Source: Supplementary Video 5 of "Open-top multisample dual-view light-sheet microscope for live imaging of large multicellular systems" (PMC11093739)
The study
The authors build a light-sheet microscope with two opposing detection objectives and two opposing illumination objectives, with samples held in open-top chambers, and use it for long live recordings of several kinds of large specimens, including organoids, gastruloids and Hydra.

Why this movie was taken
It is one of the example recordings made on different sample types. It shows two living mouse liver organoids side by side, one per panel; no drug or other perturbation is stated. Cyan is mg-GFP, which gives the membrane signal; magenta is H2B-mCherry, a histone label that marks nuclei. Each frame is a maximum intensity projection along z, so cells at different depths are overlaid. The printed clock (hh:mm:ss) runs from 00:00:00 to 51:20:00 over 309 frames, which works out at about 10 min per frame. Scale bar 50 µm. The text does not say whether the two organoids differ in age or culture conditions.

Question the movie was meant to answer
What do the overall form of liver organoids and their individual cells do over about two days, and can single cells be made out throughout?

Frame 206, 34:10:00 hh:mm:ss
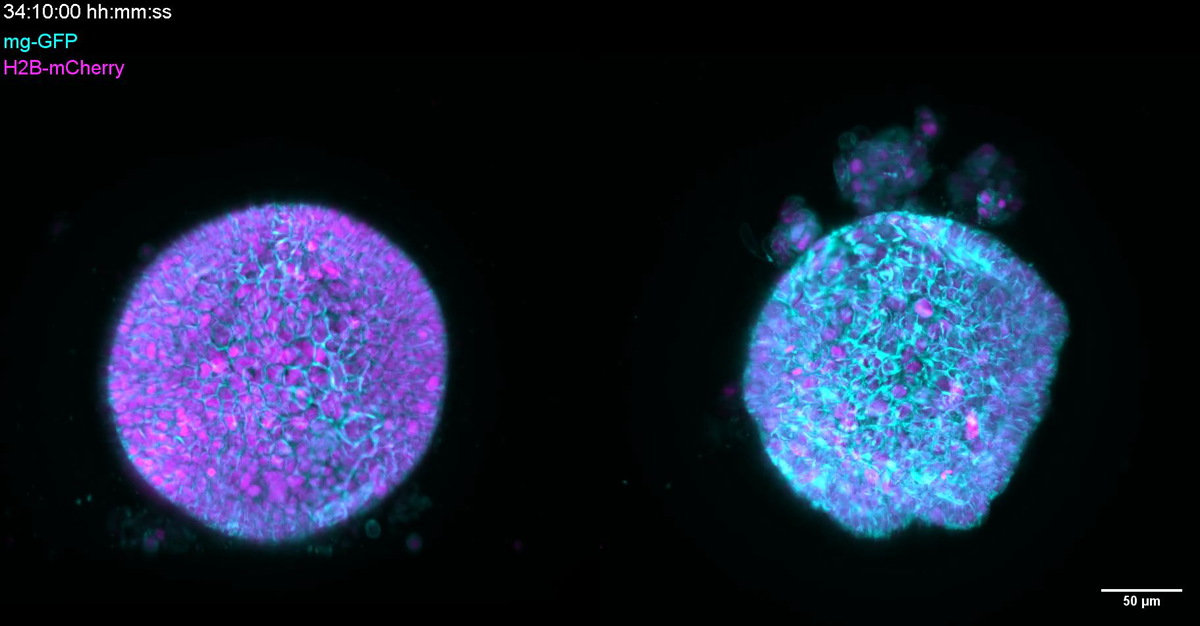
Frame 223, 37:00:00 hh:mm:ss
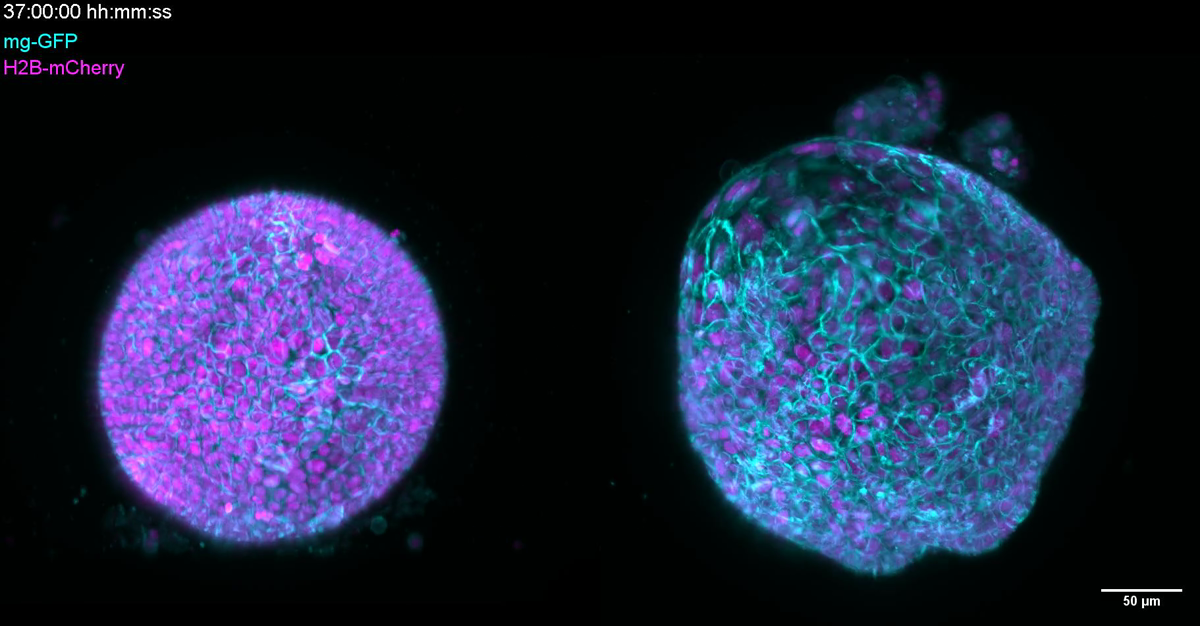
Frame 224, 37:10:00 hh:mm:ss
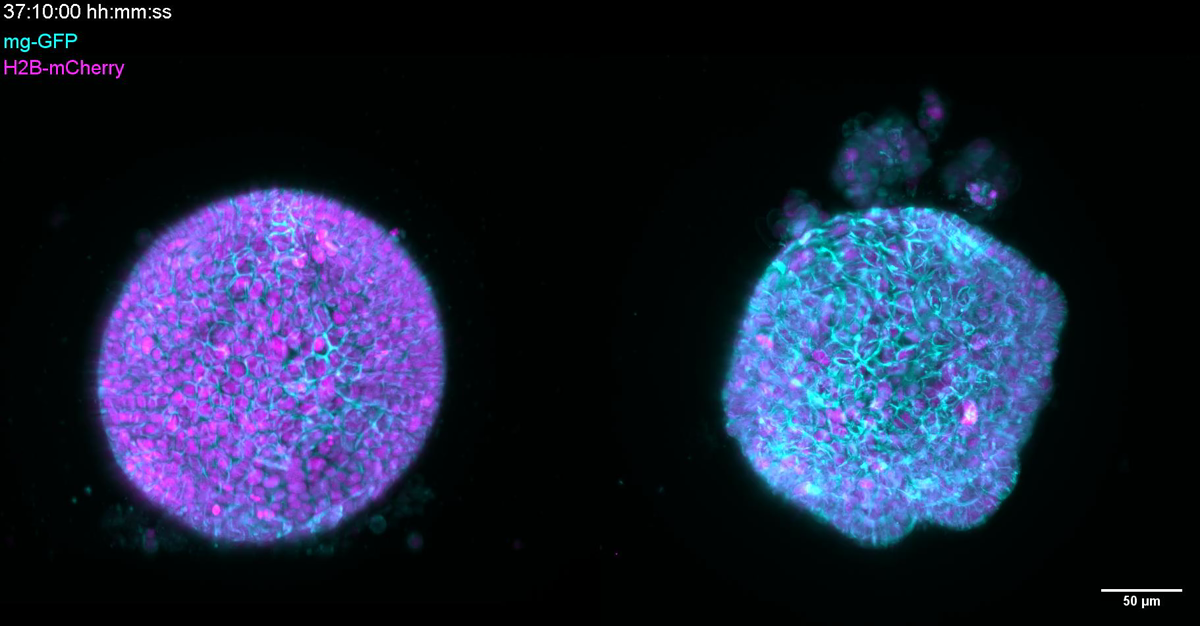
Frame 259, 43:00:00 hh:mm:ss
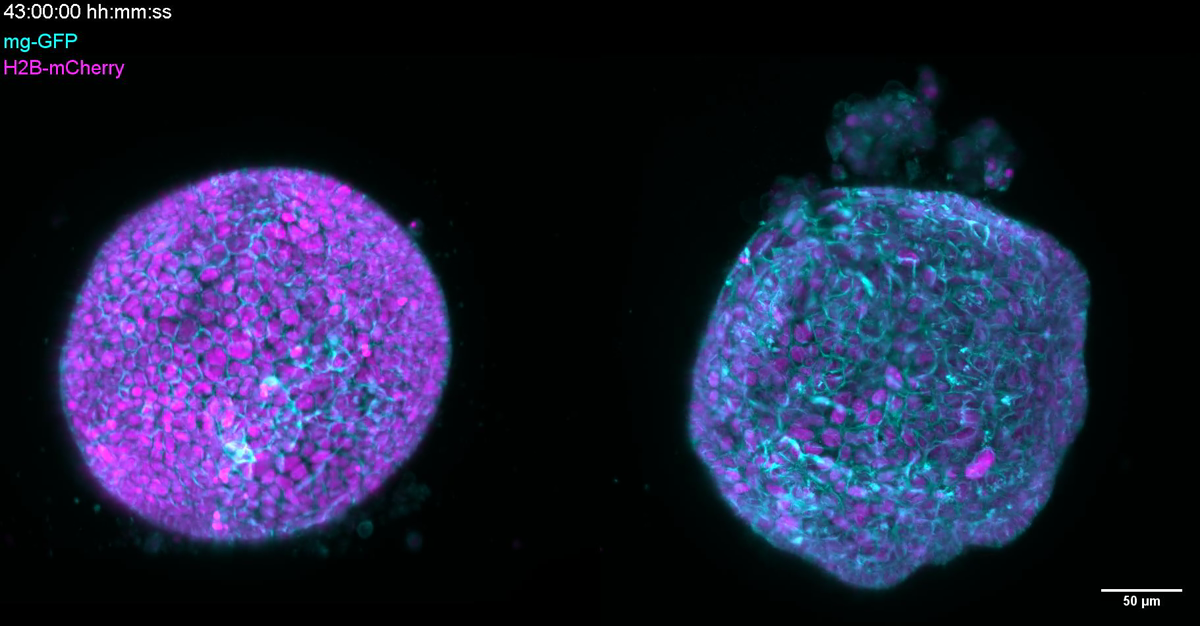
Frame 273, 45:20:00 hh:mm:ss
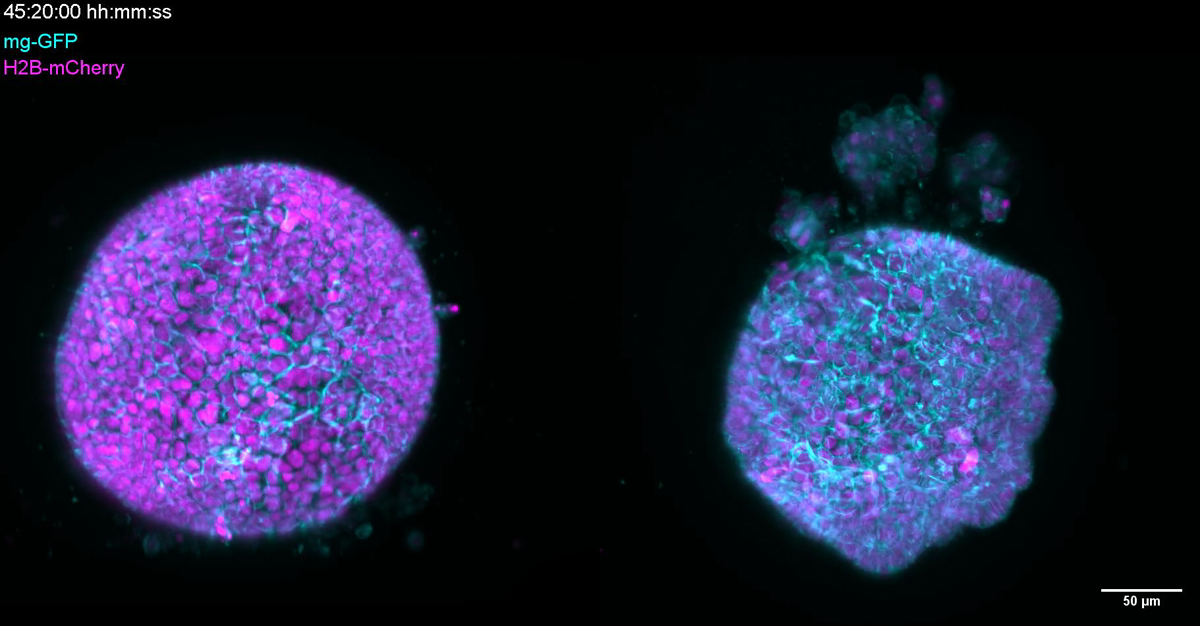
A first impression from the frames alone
The same wall patch repeatedly balloons into a thin blister and sometimes empties last. Seen: the shoulder thins, with sparse membranes and broad nuclei, at 33:40, 36:40 to 37:00, 39:30, 42:30 and near 48:00, then recrowds after each vent. At 40:10 and 48:10 it stays distended after the rest has drawn in. Established: epithelial domes can show superelastic behaviour, with highly stretched and barely stretched cells coexisting at similar tension. Inference: this may be a spontaneous, spatially fixed version in an organoid, with memory between cycles and internal fluid transfer from stiff to compliant wall. At 31:30 the most stretched region was the peak among the clusters, so the compliant site may have shifted or extended.

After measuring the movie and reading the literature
Organoid wall balloons repeatedly at one thin shoulder
In one mouse liver organoid that repeatedly swelled and collapsed, one part of the wall stretched thin at seven of nine late peaks, and in two of four step-wise collapses it clearly stayed stretched after the rest of the wall had drawn in.

What cannot be tested comes first: there is no tension, pressure, 3D thickness or gel map, so the superelastic mechanism is inference. One organoid shows the event; the other organoid in the movie does not.

The organoid fills slowly and vents abruptly, a cycle known from other epithelial organoids (PMC7903752). The question is whether one piece of wall behaves differently, and it does. At seven of nine peaks from frame 188 on, the upper or upper-left wall thins while almost nothing elsewhere passes the same threshold. The two exceptions ended at smaller size. The zone carries a few broad flat nuclei. It is only roughly fixed: its centre drifts from about 97 to 130 degrees, and its area shrinks over time. It yields late, dropping steeply in relative membrane signal only near the top of filling.

Does it sometimes empty last? Only four of nine vent episodes paused at an intermediate size that allows comparison with filling at the same radius. Two are clear. At frame 242 the shoulder ratio is 0.63, against 1.48 before and 1.47 after; at frame 290 it is 0.88 against 1.38 and 1.32. The nuclear channel agrees, and left, bottom and right control sectors change far less. One episode, frames 189-190, is weak and depends on the sector chosen. One, frames 257-259, is equivocal and by its end runs against the claim. So 'sometimes' is the right word. At frames 240-241 the body held a reduced size for two frames with the shoulder still thin, which argues against scan smear or simple slow recoil, since other vents recoil the shoulder within one frame.

A compliant, sparse stretch of wall under shared pressure accounts for place, recurrence and late onset. The matched-size difference suggests path dependence. Fluid moving from stiff to compliant wall is not supported, because shoulder radius also fell in both key frames. A pocket in the gel remains a live rival: the neighbouring cluster moves 6-9 um while shoulder radius changes 34-40 um. One large nucleus can be followed for part of two cycles, but not proven through full vents.

The source paper does not mention this in the passages read, and Fig. 1k,l shows the other organoid. The nearest parallel opened is regenerating Hydra, where stretching and rupture recur at fixed foci, driven by contractile fibres. What remains new is the site-localised recurrence in a liver organoid and retained stretch in two of four partial vents: a new case of a known kind.

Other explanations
(a) Gel pocket beside the clusters lets the wall bulge there. About 25% as main cause. For: the small cluster at the shoulder moves about 10-15 px (6-9 um) between deflated and inflated states, while shoulder radius changes 55-64 px (34-40 um) in full vents, so they are weakly coupled. Against: a pocket alone does not predict retained stretch at matched size; another cluster moves up to about 28 px, so some surroundings are dragged. Depth unknown; not excluded, and the first reader's refutation test (3D gel mapping) cannot be run.
(b) Fixed differences in cell number or thickness with ordinary nonlinear elasticity, no hysteresis. About 12% as complete account. Explains recurrence, late onset and the equivocal f257-259; fails at f242 and f290.
(c) A partly sealed fluid pocket that drains later. About 5-8%. Would explain f242 and f290; full vents that empty both within a frame speak against a lasting seal.
(d) Projection or brightness artefact. Under 5%: outline and both channels agree, and control sectors and the other organoid lack it.

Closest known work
Nearest, PMC11925399 (opened at passages), regenerating Hydra: recurring local stretching at fixed foci, swelling-rupture cycles with holes recurring there, occasional 'doming' linked to non-linear material properties (citing Latorre 2018). Differs: actomyosin fibre foci are the cause, inflation itself is roughly homogeneous, and no matched-size comparison in the passages read.
PMC7903752 (opened at passages), pancreas and cholangiocarcinoma organoids: size oscillations by pressure and rupture. Differs: no site-fixed thin patch or late emptying in the passages read.
PMC10329037 (opened at passages), pressurised epithelial domes: restates active superelasticity. Differs: engineered domes. Latorre 2018 itself was not found in search and not opened.
PMC12164025 (listing only): review of history-dependent bulged or budded states in intestinal organoids.
Left as new: the recurrence at one site in a liver organoid, and retained stretch in 2 of 4 partial vents.

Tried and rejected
First segmentation returned nothing and was redone. The first area trace included outer clusters; polar radii and an eroded mask replaced it. Phase correlation of clusters was unreliable (errors 0.64-0.85); template matching replaced it, with poor or jumping matches at f216. Automatic nuclear areas failed at f241-242 and merged neighbours at f252-255; only f256 is used. Fluid transfer into the blister: not supported. Thin-area growth at f289-290 (784 to 1,688 px) partly reflects its relative threshold and is not counted as volume gain. Control-sector and narrower-sector tests kept f240-242 and f290, weakened f189 and left f257-259 equivocal; the final summary lines of that run were lost to an error.

